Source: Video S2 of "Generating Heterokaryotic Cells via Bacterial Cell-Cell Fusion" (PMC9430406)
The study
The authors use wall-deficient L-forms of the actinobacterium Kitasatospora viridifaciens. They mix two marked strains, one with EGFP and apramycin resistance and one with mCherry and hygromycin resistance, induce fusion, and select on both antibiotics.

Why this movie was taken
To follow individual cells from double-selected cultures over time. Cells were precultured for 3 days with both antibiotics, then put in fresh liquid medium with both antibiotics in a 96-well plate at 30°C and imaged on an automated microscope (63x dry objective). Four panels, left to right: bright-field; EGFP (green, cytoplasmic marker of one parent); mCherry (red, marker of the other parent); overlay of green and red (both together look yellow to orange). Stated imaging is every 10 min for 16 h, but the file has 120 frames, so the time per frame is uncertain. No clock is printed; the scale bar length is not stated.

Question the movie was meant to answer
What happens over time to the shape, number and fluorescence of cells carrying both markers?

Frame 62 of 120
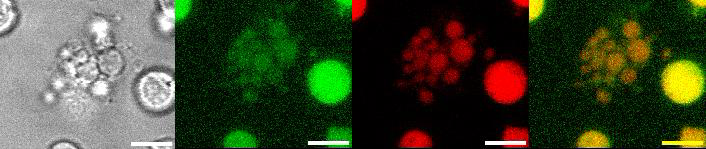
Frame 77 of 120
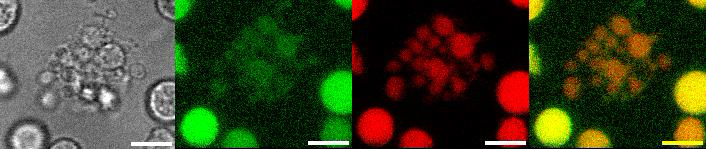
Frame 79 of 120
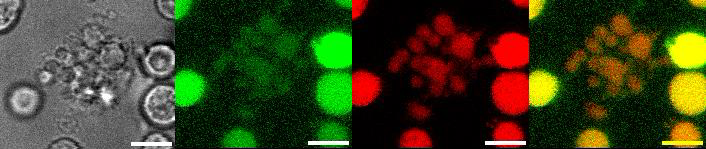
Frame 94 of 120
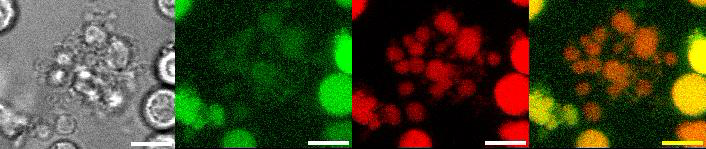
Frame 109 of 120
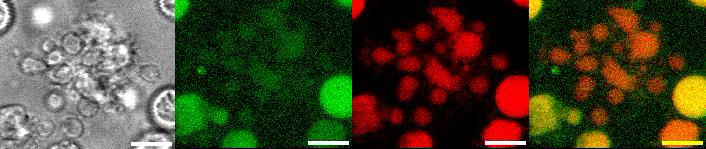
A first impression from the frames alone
Spheres look separate but do not disperse, so something unseen holds them in place. Seen: the spheres have dark gaps between them by frame 94 and spread slowly outward together. The bead beyond the margin stays near its place from the fifties to frame 120, while unattached neighbours cross the field in one interval. Established: free micrometre-sized bodies in liquid should diffuse or drift away over minutes. Inference: the apparent progeny are still joined by membrane necks too thin to carry visible cytoplasm, glued to the well bottom, or embedded in released DNA or matrix. If necks persist, this may be one branched cell rather than a population. That would change what 'number of cells' and inheritance of two genomes mean here.

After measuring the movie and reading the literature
Some daughter spheres stay tied to their cluster
The small wall-less cells made by a fused bacterium stay near their cluster; one of about eleven outer cells shows a visible stalk to it, the paper already says daughters stay attached, and simple resting on the glass could hold the others.

What cannot be tested comes first: there is no membrane dye, bleaching, flow or DNase here, so nothing shows whether the spheres share cytoplasm. One test that could be run went against the first reader's argument and against my own draft.

The colony grows from one deformed, double-marked L-form into a cluster that spreads but does not scatter. The same is seen in Video S2. I could follow one outer bead reliably, over frames 53-113. Its mean squared displacement grows from 0.28 to only 0.78 um2 over 16 frames, and it creeps outward by about 3 um. After frame 113 its identity is uncertain. A lower bead wanders over nearly 5 um and comes back (rough track).

Staying put is not special to the colony. A bottom-edge cell barely moves, several isolated S2 cells stay for 50-60 frames, and the surviving sphere in S3 stays for all 42. A large isolated cell at the right edge wanders as much as the bead: 0.30 to 0.72 um2. The plate was centrifuged to settle cells. So limited motion does not demand a tether, even though many other bright cells appear for a single frame.

Direct evidence for a link comes from one body. Left of the colony, bright-field shows it drawn into a narrow stalk that reaches the cluster in frames 115-116 and 118-119, with a teardrop pointing inward at 107 and 111. Its green-to-red ratio matches the colony in all 8 frames measured and not the yellower immigrant cluster nearby, so it is very probably a daughter. That is 1 of about 11 outer spheres counted by eye. The stalk is seen; that it is membrane is inferred. What holds the other ten or so is untested: necks, the glass, crowding or matrix all remain possible. I put necks holding most of them at about 45%.

The paper already says that daughters tend to remain attached and are hard to count, and cites this movie for daughters visibly attached. Figure 3 marks these beads. Its Figure 2C shows mostly single fused cells in suspension, so any links do not seem lasting in handled cultures. The mechanism is in print for Listeria L-forms, with dye, stretching and GFP exchange (PMC5123018), and tethered bead strings are known in Gram-positive protoplasts (PMC10963365). The finding is real in outline, ordinary, and narrower than first written.

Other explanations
1. Resting on or sticking to the well bottom. For: the plate was centrifuged to settle cells; isolated cells stay in the main movie, S2 and S3, and one is as mobile as the right bead. Against: does not give a stalk. About 45% as main holder of most outer spheres.
2. DNA or other matrix. For: debris and lysed neighbours. Against: no direct sign; a body drawn into a stalk suggests a pull on membrane, though a strand could do that. No stain. About 10% as main holder.
3. Crowding. Fits the packed core, not beads across clear medium. Contributor.
4. Artefact of registration or repeated frames. Excluded: minimum mean frame difference 11.5 grey levels; the glued cell keeps place to about 0.1 um.
5. The stalked body is an immigrant. Disfavoured: its colour matches the colony in 8 of 8 frames measured.

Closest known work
Nearest: PMC9430406 (source, opened), same cells and same movie, states attachment. PMC5123018 (opened by passages): Listeria L-forms in liquid linked by elastic membrane tubes; FM4-64 stain, strand stretched from 0.3 to 28 um by flow, GFP exchange after bleaching; differs in species and not fusants. PMC10963365 (opened by passages): Gram-positive protoplasts form bead strings on membrane tethers, some not detaching at once; shaking removes these forms. PMC6279842 (opened by passages): actinomycete L-forms proliferate by blebbing, vesiculation and tubulation. Left as new: only the motion measurements and one resolved stalk in a K. viridifaciens fusant, both minor.

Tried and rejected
My first draft argued that the outer bead moves 25-fold more (MSD) than a glued cell and returns, hence a leash. Rejected: a large isolated cell moves as much. The argument 'free spheres always leave' was rejected because isolated cells stay. Automatic linking of eight spheres, and trackers for the left bead and the lower bead after 94, hopped between objects and are not used. Phase correlation on debris was unstable when cells crossed it. Red gaps are not proof of separation: at 116 bright-field shows a stalk where red is rounder. Persistence of the right bead to frame 120 could not be verified.

